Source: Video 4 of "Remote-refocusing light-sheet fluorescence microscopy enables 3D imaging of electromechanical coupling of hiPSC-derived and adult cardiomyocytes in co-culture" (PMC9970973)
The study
The authors place freshly isolated adult rat left-ventricle cardiomyocytes (adult-CM, usually quiescent) on a layer of human induced pluripotent stem cell-derived cardiomyocytes (hiPSC-CM, able to beat spontaneously). They image the live co-culture in 3D with a light-sheet microscope that refocuses remotely, without moving the sample, to study how the two cell types interact.

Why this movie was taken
It is an example 3D recording of a day 1 (about 24 h) co-culture, without electrical pacing. Green is Fluo-4, a calcium indicator loaded into both cell types (brighter when calcium rises); magenta is CellMask Orange, a plasma membrane stain. Three orthogonal cuts through the same volume are shown: YZ (top left), YX (bottom left) and XZ (right). Z is height above the coverslip. The orange box marks a measured region in an adult-CM, the blue box one in hiPSC-CM. 8 volumes per second; printed clock 0.0 to 14.8 s; playback 2× real time. Scale bar 20 µm.

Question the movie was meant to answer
Without pacing, does calcium change over time in the adult-CM and in the hiPSC-CM, and how do the timing, size and time course compare between them?

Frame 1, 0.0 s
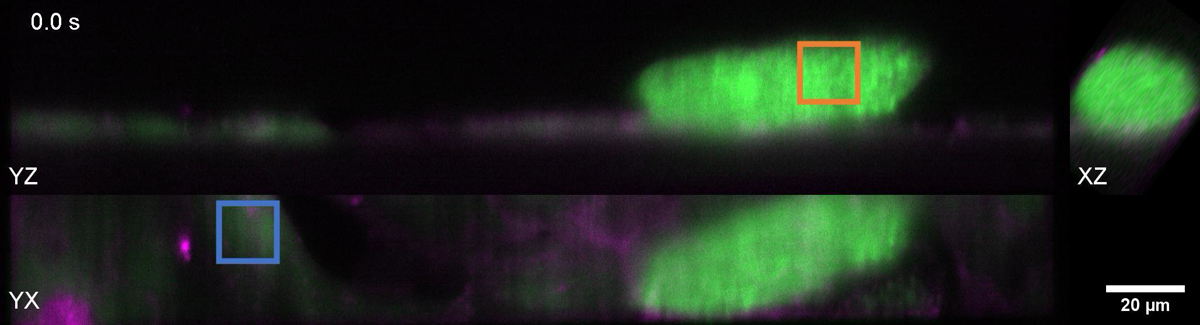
An adult rat ventricular myocyte lies on a sheet of human iPSC-derived cardiomyocytes, about a day after the two were put together. The adult cell keeps a rod-like form, roughly 75 µm long and 20 µm thick, while the hiPSC-CM form a layer only several micrometres thick, with a gap near the blue box. In cardiomyocytes generally, depolarisation opens L-type calcium channels, and the entering calcium triggers ryanodine receptors to release much more from the sarcoplasmic reticulum. SERCA and the sodium-calcium exchanger then clear it. In adult cells, T-tubules make this release fast and uniform; hiPSC-CM usually have few or none, so their transients tend to be slower, but they can fire spontaneously. Adult ventricular cells normally wait for a stimulus. With no pacing, the recording asks whether the adult cell stays quiet, follows the hiPSC-CM beneath it, or releases calcium on its own.

At 0.0 s, Fluo-4 is bright throughout the adult cell and dim in the sheet. This could mean raised calcium, but the adult cell's thickness and its dye loading could also account for it. One frame cannot separate rest from a transient, so each cell's later changes must be judged against its own baseline. The closely apposed cells could interact, but contact alone does not demonstrate electrical coupling.

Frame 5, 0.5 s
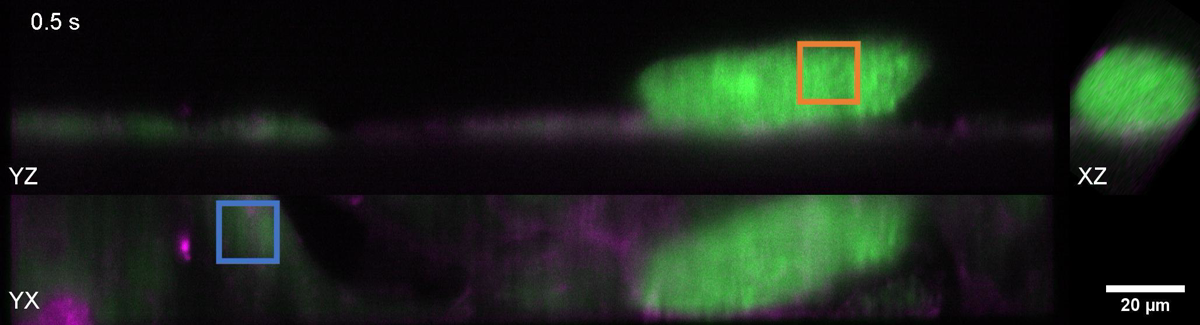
The adult myocyte is removing calcium. Fluo-4 in the orange box falls by about a tenth in this half second, and the rest of the rod dims evenly with it, with no wave and no movement of the ends. CellMask stays steady, so the fall belongs to the calcium signal. It is probably the declining phase of a transient that began before the recording, with SERCA returning calcium to the sarcoplasmic reticulum and sodium-calcium exchange expelling the rest. In adult rat cells this decline usually takes a few hundred milliseconds, so this one may be slow. Photobleaching could add to it, but would have to act mainly on the adult cell.

The hiPSC-CM, including those in the blue box, do not dim with it. Their Fluo-4 holds level or rises by a few per cent. Either they are at rest, or they are near the top of a slower transient of their own. Their next change should decide: a fall would mean that their calcium is raised now. The adult cell's brightness therefore reflects raised calcium as well as its thickness and dye loading.

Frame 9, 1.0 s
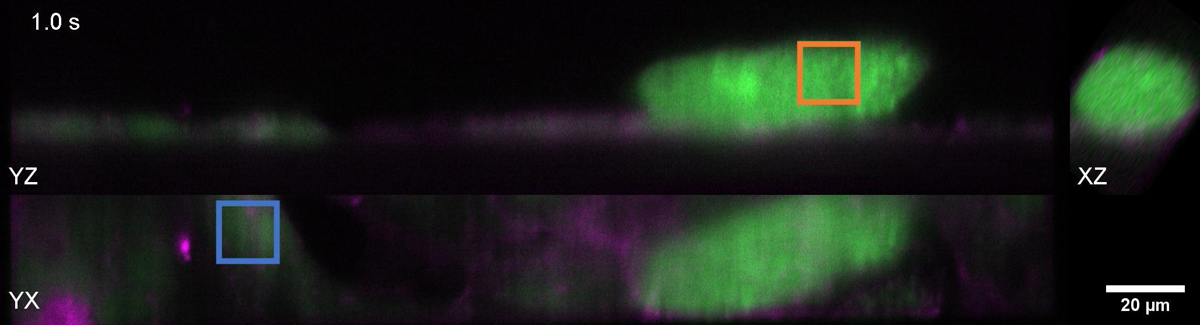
The adult myocyte continues to clear calcium, at least as fast as before. Fluo-4 in the orange box loses more than another tenth from 0.5 to 1.0 s, evenly along the rod, with no new rise, travelling band or shortening. The hiPSC-CM in and around the blue box still hold nearly the same level, down only a few per cent. Bleaching common to both cell types would have dimmed them together, so calcium removal by SERCA and sodium-calcium exchange in the adult cell is the better explanation.

One patch inside the adult cell stays bright without spreading and dims more slowly than the cytosol beside it, so it stands out more at 1.0 s than at the start. A calcium wave would move on, typically at about 100 µm/s. The delay fits a nucleus, which in adult rat ventricular myocytes follows the cytosol late and with a much slower decay (PMC10705675).

Neither cell type has produced an upstroke within the recording yet, so coupling remains untested.

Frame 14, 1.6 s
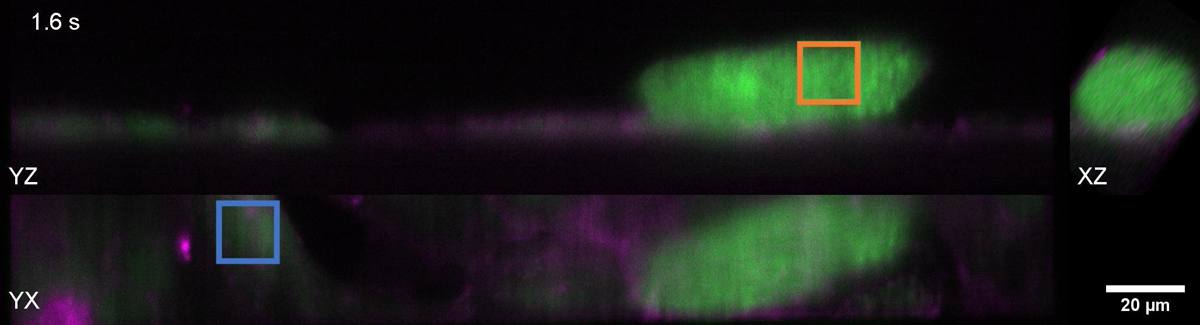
Both cell types are now removing calcium. The adult myocyte's decline slows: Fluo-4 in the orange box falls by a further twelfth or so from 1.0 to 1.6 s, as expected when less excess calcium remains for SERCA and sodium-calcium exchange. The hiPSC-CM start to fall only now, by roughly an eighth in the sheet left of the gap and by less in the blue box. Their steady level during the first second was therefore probably the top of a slow transient, not rest. The bright patch inside the adult cell stays in place, and the rod neither shortens nor shifts.

The absence of new release in the adult cell is expected. In ventricular myocytes a strong inward-rectifier potassium current (IK1) holds the membrane near −80 mV, well below the threshold for opening L-type channels. hiPSC-CM usually have little IK1, so they can drift to threshold and fire unprompted, but often only every second or more. Paired declines suggest that the two cell types beat close together before the recording began, though no shared upstroke has been seen.

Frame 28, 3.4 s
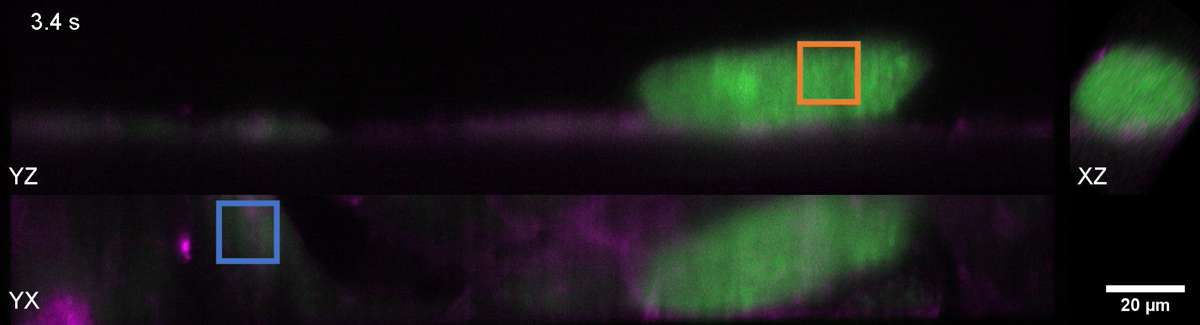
The hiPSC-CM clear most of their remaining calcium, while the adult myocyte approaches its resting level. Fluo-4 falls by about a third in the sheet left of the gap and by nearly a quarter in the blue box between 1.6 and 3.4 s. The adult cell dims by only about a tenth, with the change shrinking towards the end. This difference argues against bleaching alone, although dye in the two cell types could bleach differently.

A decline in the sheet lasting more than two seconds fits slow removal by SERCA and sodium-calcium exchange. hiPSC-CM are reported to have substantially slower calcium upstrokes and declines than adult cells, with missing T-tubules as one reason (PMC5808345). The adult cell began its fall earlier and finished more of it sooner.

The adult cell shows no release, wave or shortening, and its bright patch stays put. The falling phase is not the moment that would excite a neighbour. Testing coupling needs the next upstroke, when depolarisation could pass between the two cell types.

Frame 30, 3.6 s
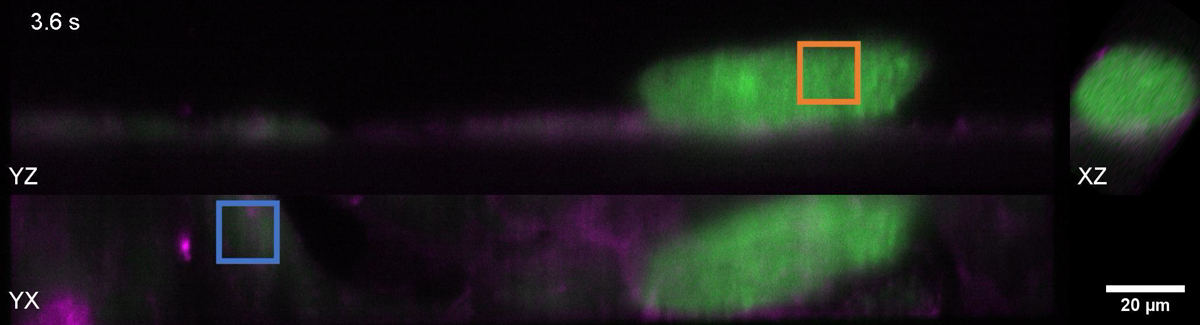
Both cell types begin to release calcium, apparently together. From 3.5 to 3.6 s Fluo-4 rises along the adult myocyte's lower side, by roughly a sixth in the cut near the sheet, while its upper part and the orange box have not changed. In the same volume the hiPSC-CM left of the gap brighten by about a tenth. The blue box itself does not yet clearly rise.

The split inside the adult cell could look like a calcium wave climbing from the underside. However, the dividing line runs across the rod along one sloping plane, and the separate sheet cells divide at about the same place across the width of the field. Cells this far apart would not share a wave front. The line therefore more likely marks how far the volume scan had reached when they fired: the parts scanned last had already risen.

An action potential in each would explain this. In the adult cell T-tubules would carry it inward, so the whole depth should be bright in the next volume. The onsets are too close to order at this volume rate, so either cell type could have led.

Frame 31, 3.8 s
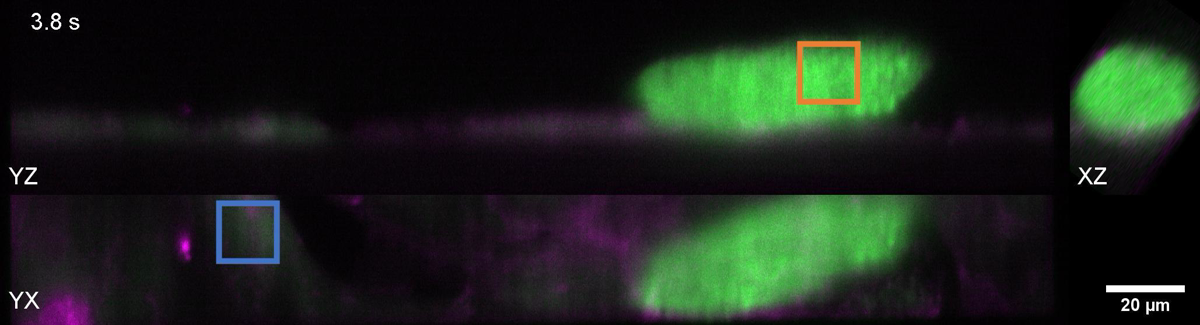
The adult myocyte has now released calcium throughout its volume. By 3.8 s Fluo-4 in the orange box stands about half again above its 3.6 s level, and the cell is brighter from end to end and top to underside in all three cuts. A calcium wave at about 100 µm/s would cover only some 20 µm of this 75 µm rod in 0.2 s, so the near-uniform rise points to an action potential: T-tubules carry depolarisation inward, and L-type channels trigger ryanodine receptors throughout the cell almost together. The fixed bright patch rises by only about a quarter, as a nucleus filling by diffusion from the cytosol would.

The hiPSC-CM climb at the same time but more slowly. The sheet left of the gap is about a fifth above its level at 3.5 s, and the blue box only a few per cent. Slow release is expected where T-tubules are sparse, because calcium must spread inward from the cell surface.

The two cell types started within about one volume of each other, so they were probably excited together, but this does not show which depolarised first. The rod has not shortened, though contraction normally lags calcium.

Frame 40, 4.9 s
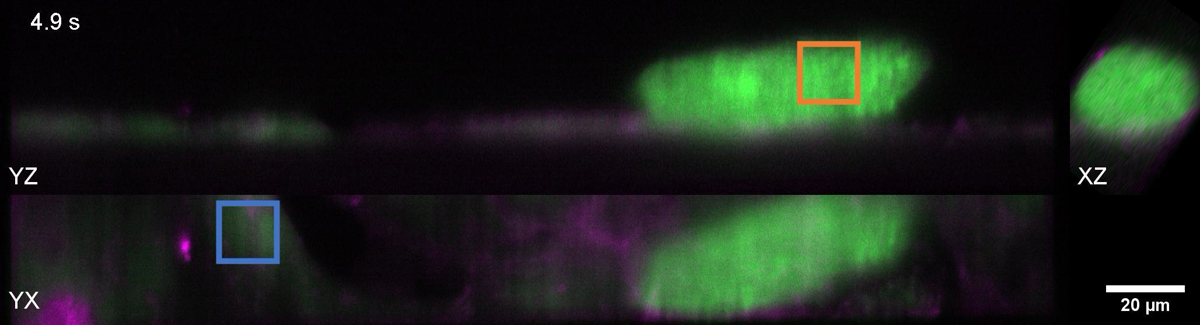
The adult myocyte peaks and starts to clear calcium while the hiPSC-CM complete their slower rise. Fluo-4 in the adult cell creeps up to a rounded peak at about 4.1 s, then falls evenly along the rod, losing about a third of its rise by 4.9 s. That fall does not start steeply, so release or calcium entry may continue for some tenths of a second before SERCA and sodium-calcium exchange dominate. The bright patch peaks later, near 4.4 s, and stands out again as the cytosol dims, which suits a nucleus. The rod does not shorten.

The hiPSC-CM left of the gap peak at about 4.6 s, some two thirds above rest, and the blue box near 4.9 s, about a third above rest. These fractions are of the same order as the adult cell's rise of about 60%, although the dim sheet changes far less in absolute brightness. The layer between the gap and the adult cell also brightens, only partly from the adult cell's scattered light.

The sheet's rise thus takes about a second, against one or two volumes for most of the adult cell's. Near-simultaneous onset hints at coupling, but one shared beat could be coincidence.

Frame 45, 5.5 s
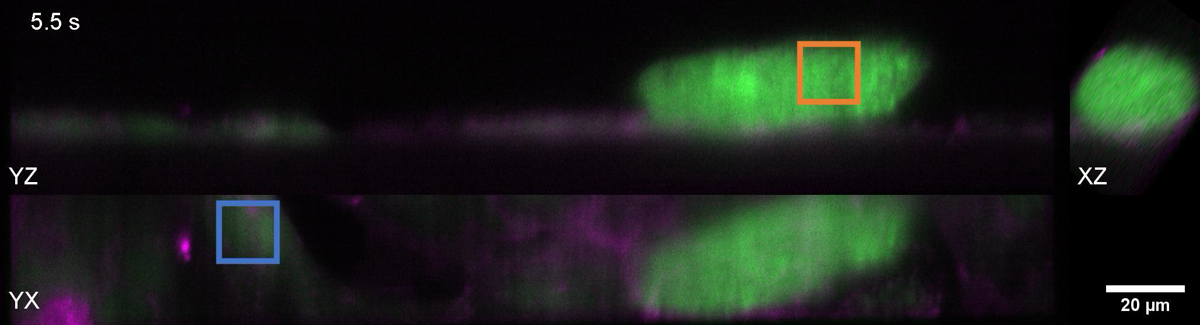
The adult myocyte is in the main part of its calcium removal, while the hiPSC-CM still hold most of their rise. Fluo-4 in the orange box falls by more than a tenth over these 0.6 s, passing half of its rise at about 5.3 s, evenly along the rod. That is over a second after the peak, whereas adult rat transients usually halve within a few hundred milliseconds. Calcium leaving the dye slowly, cool conditions or reduced SERCA activity after a day in culture could stretch it. So could a lengthened action potential, if gap junctions tie the cell to hiPSC-CM that stay depolarised for longer; these are guesses.

The sheet left of the gap has begun to fall but keeps about three quarters of its rise, and the blue box about nine tenths, so the sheet's transient is the longer of the two.

This pairing, an adult cell dimming quickly over a sheet still raised, closely repeats the opening second. Matching the two adult declines puts the earlier upstroke about 0.8 s before recording, some 4.5 s before the one near 3.6 s.

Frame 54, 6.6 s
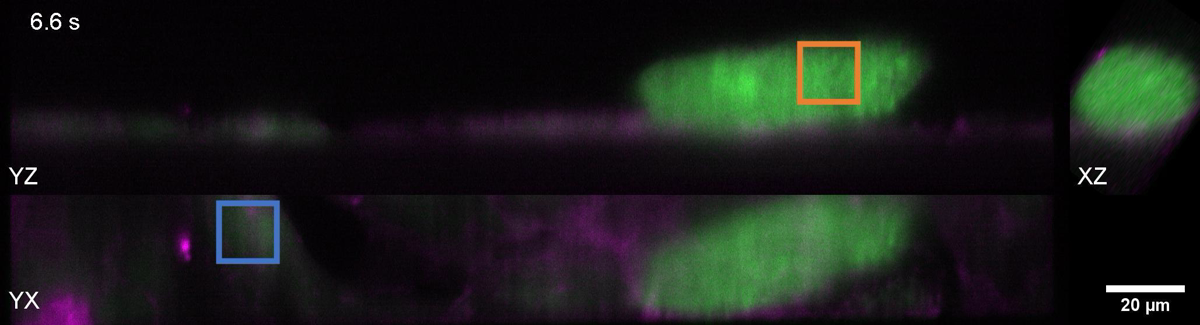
The hiPSC-CM clear most of the calcium from their last rise, and the adult myocyte moves into the tail of its own decline. In the sheet left of the gap Fluo-4 falls by about a quarter from 5.5 to 6.6 s, leaving about a fifth of its rise; the blue box falls more slowly and keeps some two fifths. The adult cell dims by about a tenth, also to about a fifth of its rise, with no wave, local release or shortening.

Measured at half height, the transient lasts a little over two seconds in the hiPSC-CM and about 1.6 s in the adult cell, so the sheet outlasts the adult cell by roughly half to three quarters of a second. Fewer SERCA pumps and a less developed sarcoplasmic reticulum probably make removal slow in the immature cells, although a longer action potential could also keep calcium entering.

The adult cell does not fire while the sheet's calcium is falling. This is expected if coupling is electrical, because an upstroke, not calcium decay, would excite it. The sheet's fade repeats the decline seen before 3.4 s, supporting an earlier beat before recording began.

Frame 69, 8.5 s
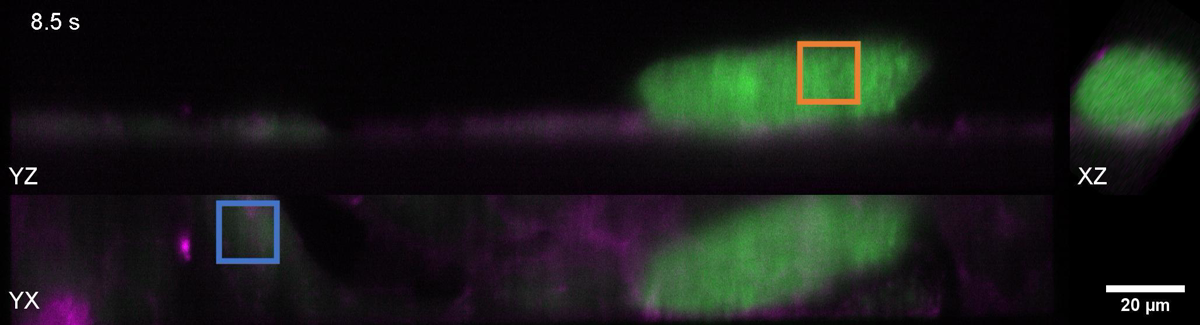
The co-culture is resting between beats, and neither cell type fires from 6.6 to 8.5 s. In the blue box and the sheet left of the gap, Fluo-4 fades a little further and then stays low. The hiPSC-CM have therefore probably returned most of their calcium to the sarcoplasmic reticulum or pumped it out, some four seconds after both cell types fired.

The adult myocyte, including the orange box, changes very little, with no wave, local release or shortening. This levelling argues against bleaching as the main cause of its earlier dimming, since bleaching would continue at a similar pace, and favours the tail of a transient.

By 8.5 s, 4.7 s have passed since the adult upstroke, so any shared rhythm is slow. Slow pacemaking in the hiPSC-CM could set such an interval, but this pause cannot show which cell leads. A second rise that begins in both cell types together would make chance pairing less likely.

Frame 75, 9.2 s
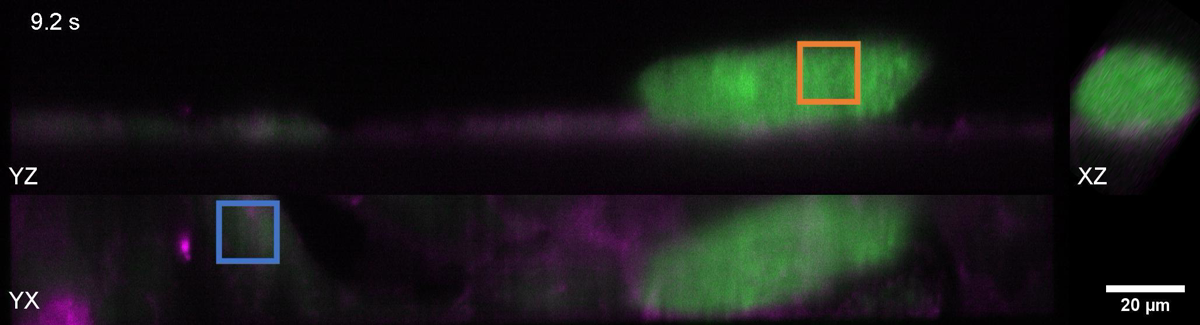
Both cell types stay at rest through 9.2 s. Fluo-4 in the adult myocyte, including the orange box, holds level apart from flicker, and the rod neither shortens nor shows a local release or wave. The hiPSC-CM in the blue box and beside the gap keep the low signal they had reached by 8.5 s.

This steady level suggests that both cells have reached diastolic balance, with the small calcium leaks matched by SERCA and sodium-calcium exchange. The adult sarcoplasmic reticulum is probably refilled, yet it shows no spontaneous wave, as an overloaded store often would. That makes calcium overload a less likely cause of the adult cell's uniform rise at 3.8 s.

The pause since that upstroke is now 5.4 s. If the opening decline was the tail of an earlier beat shortly before recording, its spacing was probably four to five seconds, so the rhythm may be somewhat irregular. Coupling is still supported by only one observed pair of rises.

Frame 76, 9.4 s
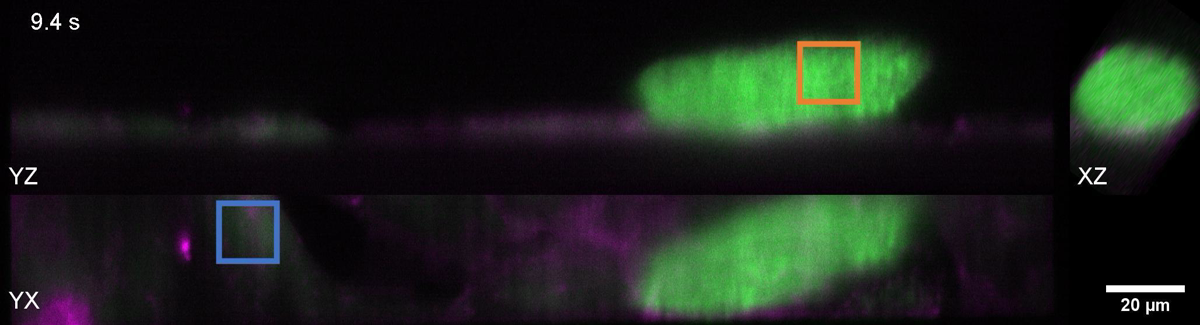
The adult myocyte fires a second time, and the hiPSC-CM start to rise with it. Between 9.2 and 9.4 s Fluo-4 in the orange box rises by about a third, and the cell brightens along its whole length and through its depth in all three cuts. No slow front crosses it, although the half away from the gap is slightly further along its rise. This again points to an action potential triggering ryanodine receptors throughout the cell, not a wave from an overloaded store. The fixed bright patch lags as the surrounding cytosol rises, and the rod has not shortened.

The hiPSC-CM left of the gap are already about an eighth brighter in the same volume; the blue box has risen by only a few per cent. The near-simultaneous onset therefore repeats that of the first recorded beat, which makes chance pairing less likely. It still does not show which cell depolarised first.

The adult upstrokes are about 5.6 s apart. The beat inferred before recording preceded the first of them by about 4.5 s, so the spontaneous rhythm is probably somewhat irregular.

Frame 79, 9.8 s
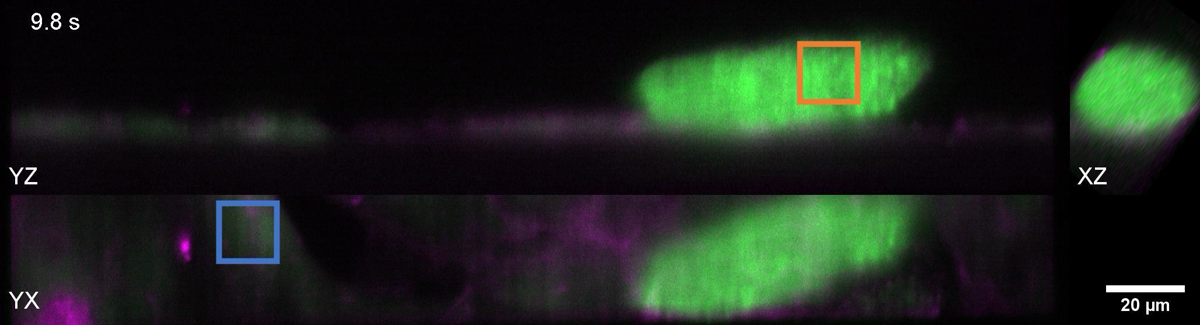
The adult myocyte is still approaching its calcium peak, and the hiPSC-CM are clearly rising. From 9.4 to 9.8 s Fluo-4 in the orange box gains a further few per cent and then levels, while the fixed bright patch gains about twice as much and stands out again. This later filling strengthens the case for a nucleus, which calcium enters mainly by diffusion through nuclear pores, giving a delayed transient in adult rat ventricular myocytes (PMC10705675).

The sheet left of the gap brightens by about a quarter over this interval and the blue box by about an eighth. They repeat the order of the first recorded beat: both cell types start together, the adult cell completes most of its rise in one or two volumes, and the sheet climbs for much longer. It still does not show which cell depolarised first.

The adult rod does not shorten: its ends stay within about 0.3 µm, whereas unloaded rat myocytes usually shorten several per cent. A myosin inhibitor would explain this. Para-nitroblebbistatin was used to immobilise adult rat myocytes in earlier light-sheet work with these dyes (PMC9971815), but this movie does not say whether it was added.

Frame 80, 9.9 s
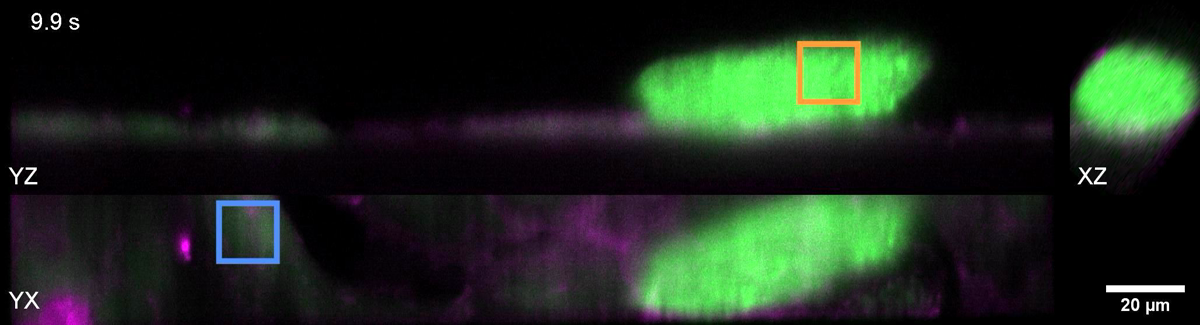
The adult myocyte has not fired again; it is at the top of its second transient. Its Fluo-4 looks clearly brighter at 9.9 s than at 9.8 s, but CellMask and the drawn boxes brighten with it and the dark background gets darker, so this is a change in display contrast, not calcium. The pattern inside the cell stays the same, with no wave, local release or shortening. A third full release only about half a second after the upstroke at 9.4 s would also need ryanodine receptors and the sarcoplasmic reticulum to recover unusually quickly.

The hiPSC-CM in the blue box and beside the gap share the same jump, so their extra brightness in this volume cannot be read as a faster calcium release.

The drawn boxes did not change at 3.8 or 9.4 s, so both of those upstrokes remain real calcium rises.

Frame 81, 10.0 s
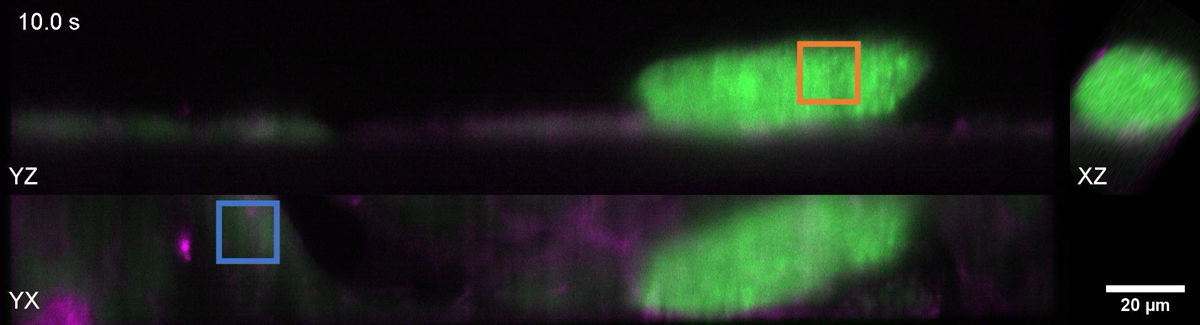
The adult myocyte has just passed the peak of its second transient, while the hiPSC-CM are still gaining calcium. The large drop from 9.9 s is the display contrast returning, because the drawn boxes and CellMask fall with it. Compared with 9.8 s, at the same display level, Fluo-4 in the orange box is lower by only about 2%, so removal by SERCA and sodium-calcium exchange is only starting to exceed release. The presumed nucleus holds its brightness, and the rod shows no wave, local release or shortening.

Over the same 0.2 s the sheet left of the gap brightens by about a tenth and the blue box by a few per cent. The hiPSC-CM are therefore still on their rising phase while the adult cell turns over, as in the first recorded beat. Slow calcium spread through cells with few T-tubules, or calcium entry through a longer action potential, could keep the sheet rising after release has finished in the adult cell.

